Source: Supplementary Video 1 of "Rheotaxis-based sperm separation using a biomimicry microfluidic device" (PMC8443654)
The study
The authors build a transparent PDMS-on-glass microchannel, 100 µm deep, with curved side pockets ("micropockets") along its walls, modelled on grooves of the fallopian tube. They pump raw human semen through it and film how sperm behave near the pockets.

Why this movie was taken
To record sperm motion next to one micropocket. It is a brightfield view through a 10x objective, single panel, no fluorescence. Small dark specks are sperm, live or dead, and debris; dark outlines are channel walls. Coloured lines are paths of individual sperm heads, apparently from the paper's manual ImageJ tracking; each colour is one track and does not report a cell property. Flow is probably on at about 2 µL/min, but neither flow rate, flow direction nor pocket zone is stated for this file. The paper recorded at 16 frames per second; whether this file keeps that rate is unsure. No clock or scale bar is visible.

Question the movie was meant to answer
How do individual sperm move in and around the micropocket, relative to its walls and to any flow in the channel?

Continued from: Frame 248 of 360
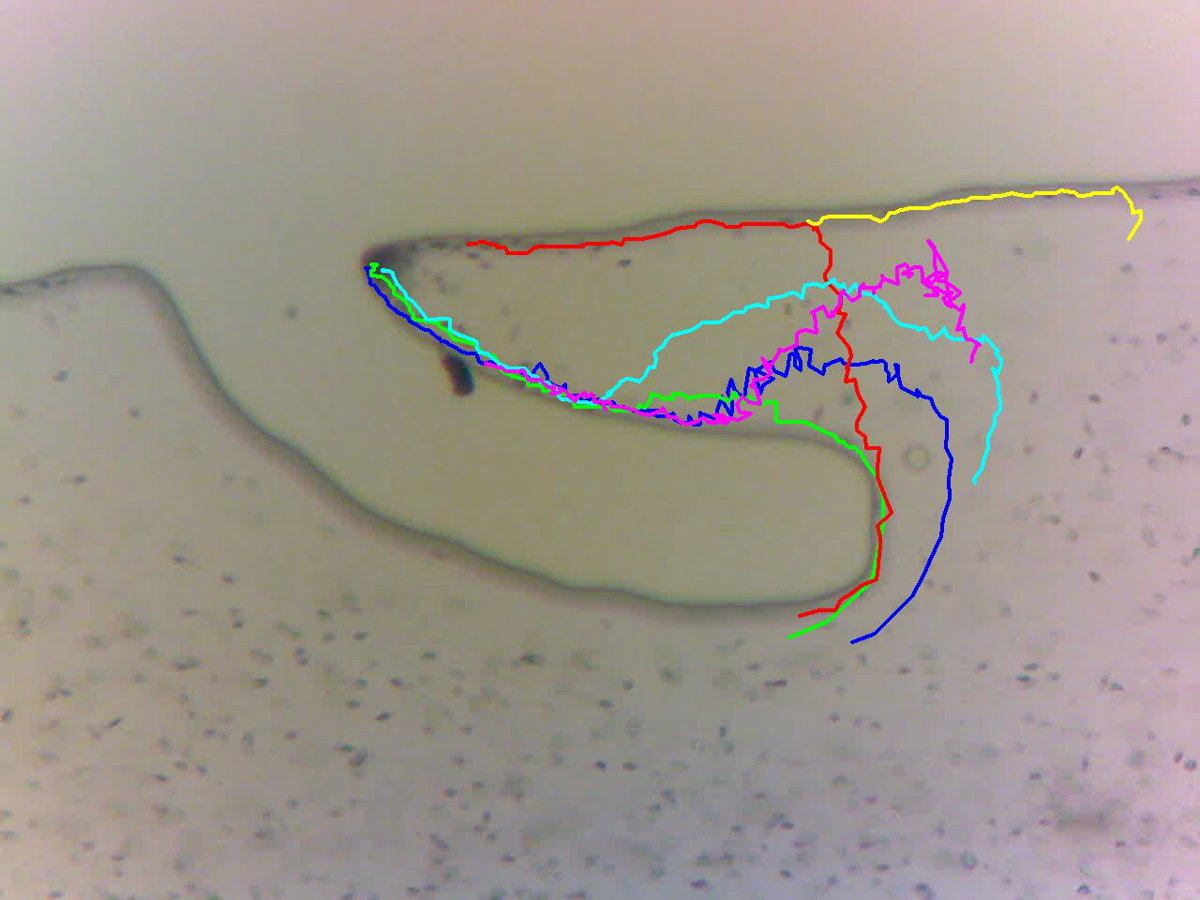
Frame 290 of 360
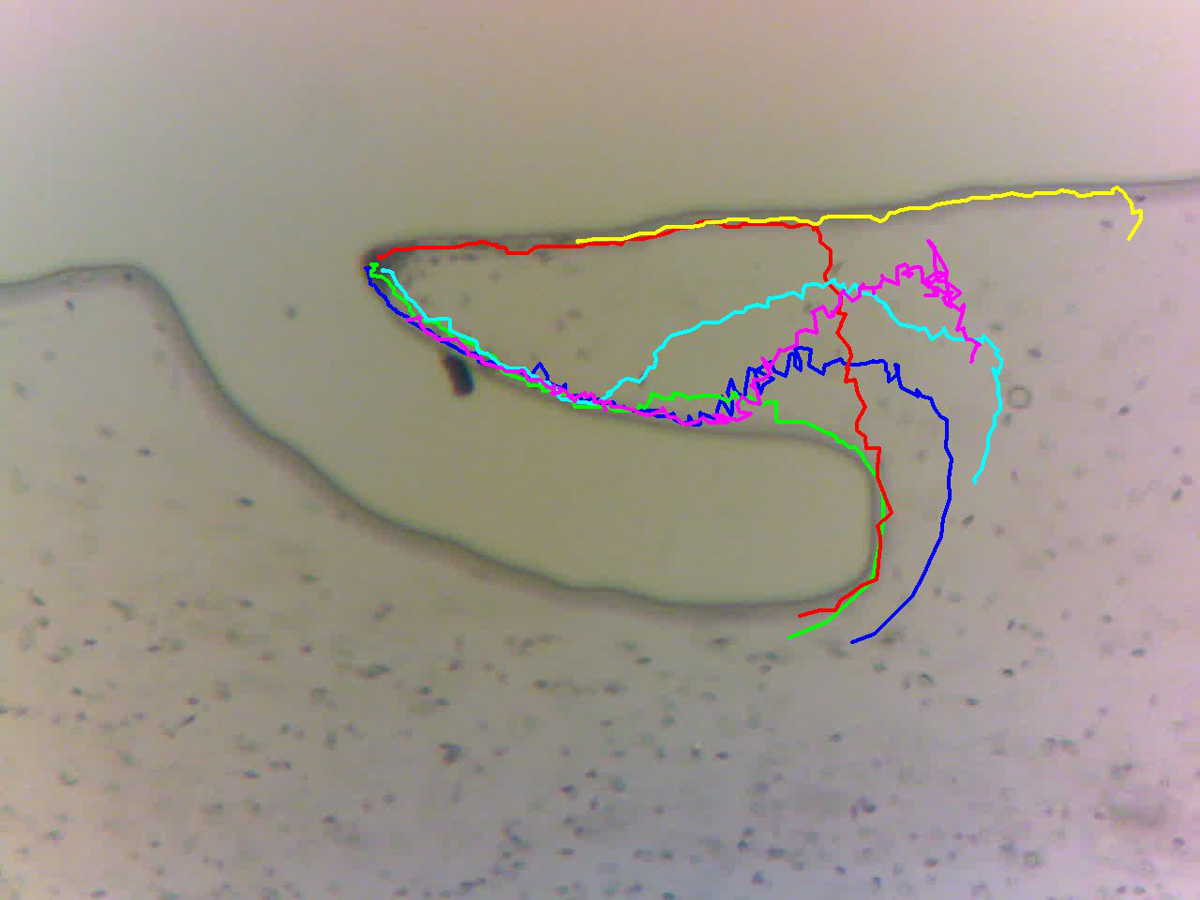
Most of the tracked sperm have now reached the pocket tip, while the body taken as passive is being carried back out, so the two have clearly parted. After its stall in the mouth, the round body drifts downstream, away from the tip and toward the opposite wall, gaining speed just as the specks in the channel speed up again. Its pause and release therefore follow the changing flow, and its path fits streamlines that bulge into the opening and rejoin the channel. Sperm moving inward are therefore probably propelling themselves, though the body samples only one depth and path.

The fifth cell reaches the tip along the wall opposite the finger, so both walls lead to the same corner. The sixth almost retraces its wall path, slowing for a while and then recovering, perhaps because its alignment with the surface was briefly disturbed. The once-dithering cell follows the finger wall close to the tip.

Untracked sperm do less well. Of two that rounded the blunt end, one dithers at the pocket entrance and the other turns and heads back downstream. No tracked sperm has turned back, but entry is clearly not the only outcome.

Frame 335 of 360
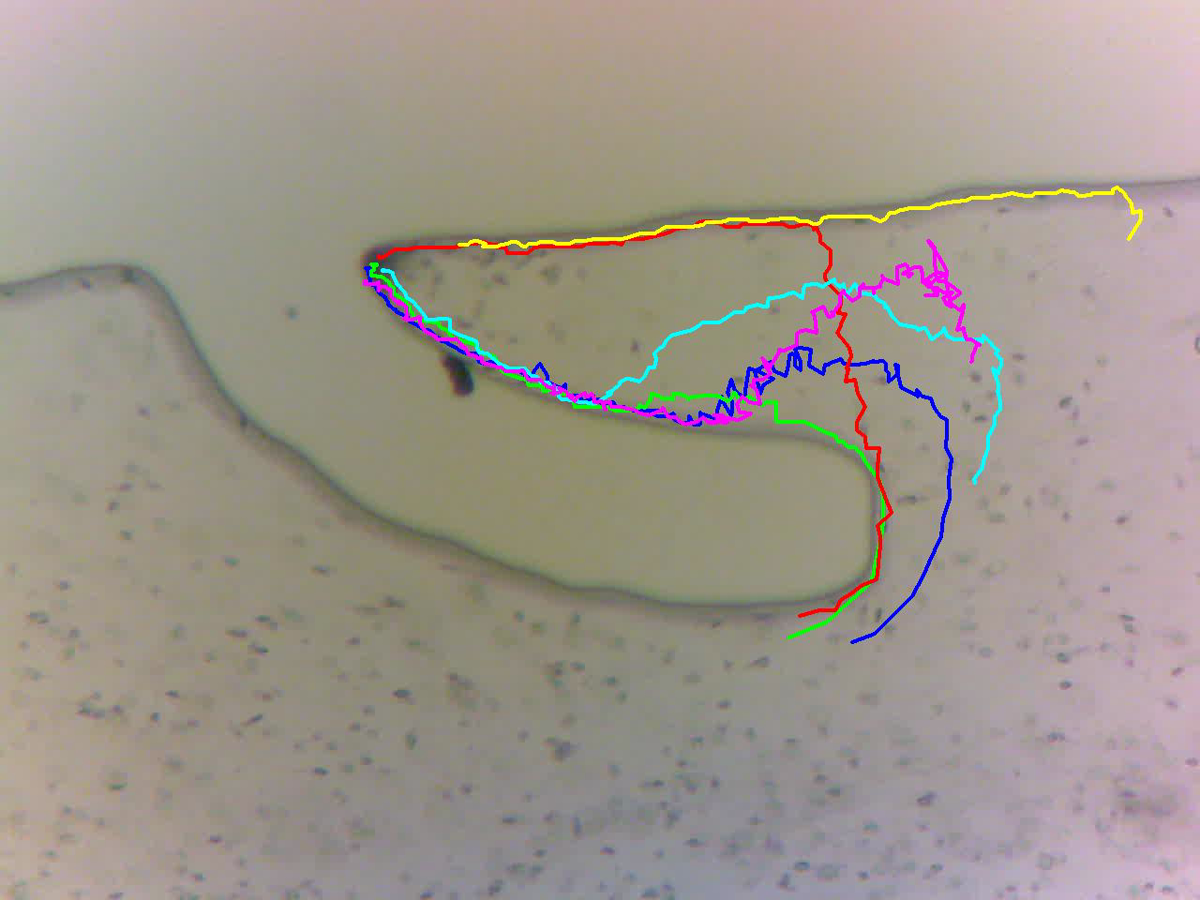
A fifth tracked sperm has now reached the closed tip, and the last is still on its way. The once-dithering cell arrives along the finger wall, so its early stalls delayed its arrival without changing where it ended up. The sixth keeps moving along the opposite wall, overlapping the fifth cell's path, as expected of a swimmer held against a surface. Its pace is steady but about half of what it was before, probably because it is entering the crowded, narrowing part of the pocket.

Meanwhile the round body drifts on downstream at roughly twice the sixth sperm's speed, slows again when the channel specks do, and leaves the view past the mouth. It entered and left while the sperm went deeper, which strengthens the case for active swimming, although it passed farther from the wall. The untracked sperm that turned back in the mouth also leaves downstream, while its companion still dithers at the entrance. Specks keep rounding the finger's blunt end, so flow still delivers cells to the mouth.

A track that no longer grows could mean that manual tracking ended in the crowd, rather than that the cell stayed.

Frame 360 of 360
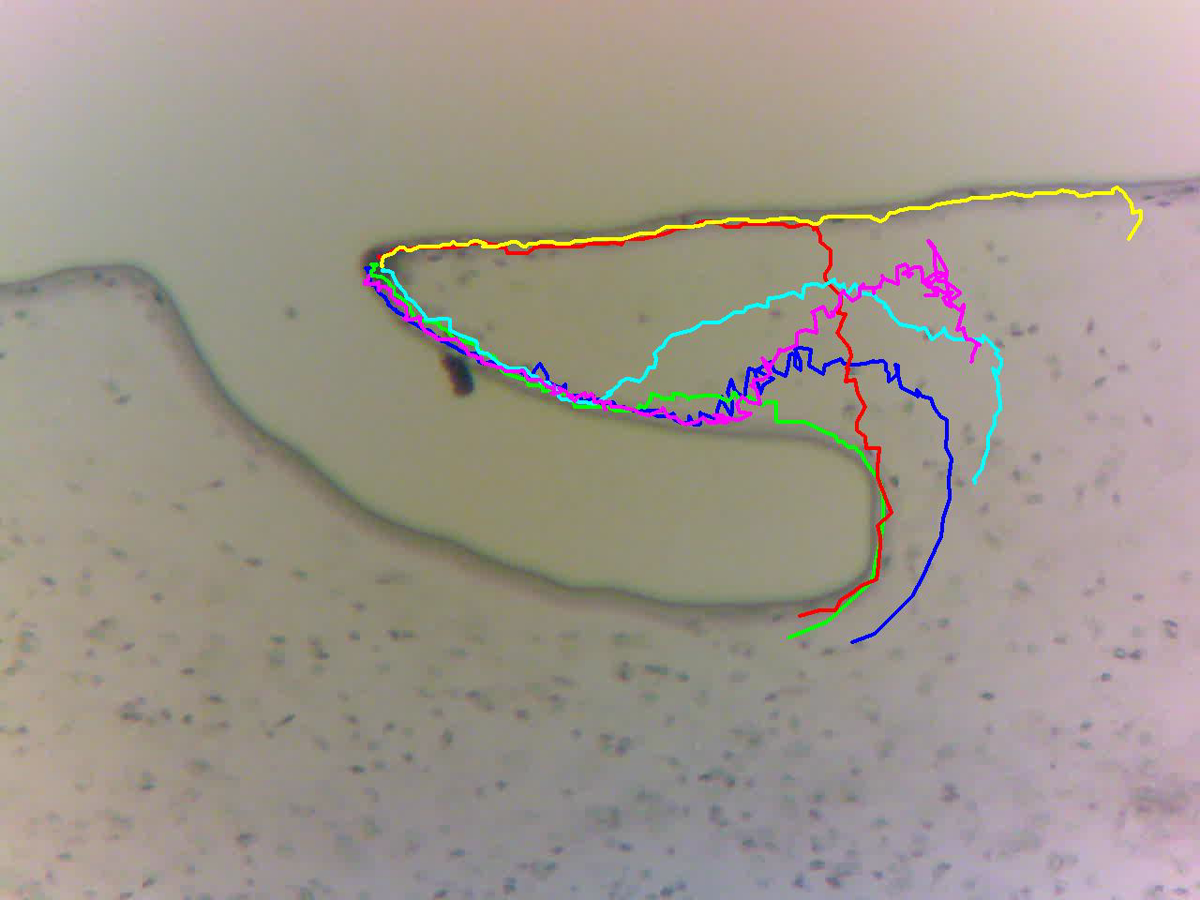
The last tracked sperm reaches the closed tip, so all six tracks now end in the same corner. The sixth cell seems to creep at first, then picks up along the wall opposite the finger and turns with the converging walls at the end. That final bend fits a swimmer that keeps pressing on a concave surface: the wall turns into its heading and redirects it, whereas at the finger's convex blunt end the fifth cell was able to leave.

Different entry routes, stalls and speeds thus led six chosen cells to one endpoint. The simplest reading is that flow brings sperm to the mouth, swimming takes them through the weak flow inside, and the walls guide them to the tip. Walls guide others out as well, so this is two-way traffic rather than a one-way trap. No chemical cue is needed, and rheotaxis remains untested.

The other five tracks do not change, so whether those cells are still there, or still beating, is unknown, and in such a crowd even a cell's identity is hard to keep. Six hand-picked cells also cannot tell us what fraction of passing sperm enters, and one untracked sperm is still dithering at the pocket entrance.

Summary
Flow carries sperm past the pocket mouth and fades inside, leaving swimming and wall guidance to take the six tracked cells to the closed tip. Other sperm leave along the same walls. If the file plays at 16 frames per second, the movie lasts about 22 s.

Early tracks round the finger's blunt end and slow past it by frame 35 (about 2 s), though no clear cell is visible under their first few frames. By frame 94 (6 s), inner cells advance individually, some zigzagging or stalling. By frame 163 (10 s), five sperm have met a wall and turned inward, and the first is at the tip. The rest arrive by frame 360, the sixth along the opposite wall.

From about frame 90, several untracked sperm leave the inner pocket along the opposite wall, passing the incoming cells, and reach the mouth by about frames 200 to 260. The channel flow keeps one direction but pulses several-fold. A round body, probably passive, stalls in the mouth when the flow drops (about frame 210) and is carried away when it recovers (about frame 270).

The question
The movie answers this partly. It clearly shows routes relative to walls: four tracked sperm reach the tip along the finger and two along the opposite wall (frames 163, 290 and 360). Some cross open fluid first, and one leaves the finger's convex end (frames 94 to 163), so wall-following is strong but reversible, and it works inward and outward.

Relative to flow, drifting specks show that downstream runs along the finger and on past the mouth, with little drift deep in the pocket. Near the opposite wall of the mouth specks also move downstream, so the sixth sperm swims against the local flow (frames 175 to 248). Rheotaxis is still unproven. Stopped tracks do not prove retention, and the six chosen cells favour inward outcomes: in the same field one sperm turns back from the mouth and another dithers at the entrance.

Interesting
First, two sperm pass the same pocket-facing corner of the blunt end, but one continues along the finger and the other departs. Small differences in heading, beat or depth might decide whether a cell holds a convex wall. The split is clear; the first cell's approach is less certain and the cause is a guess. Tracking many sperm past ends of different curvature, with and without flow, would test it.

Second, the sixth sperm travels along the opposite wall against the flow, with no eddy visible beside it, while other sperm follow that wall downstream. This could be rheotaxis or simply each cell keeping the direction it took on meeting the wall. I am sure of the path and unsure of the mechanism. Mapping near-wall flow with beads, then reversing or stopping the pump, would separate these.

Third, the pocket exchanges sperm rather than only collecting them. At least three untracked cells leave the inner pocket, at speeds much like those going in, and the number of specks inside the tip fluctuates without a lasting fall. I am sure of the departures and unsure of the balance, because track lines and crowding hide cells. Live/dead staining and longer automated tracking would measure residence and exit.

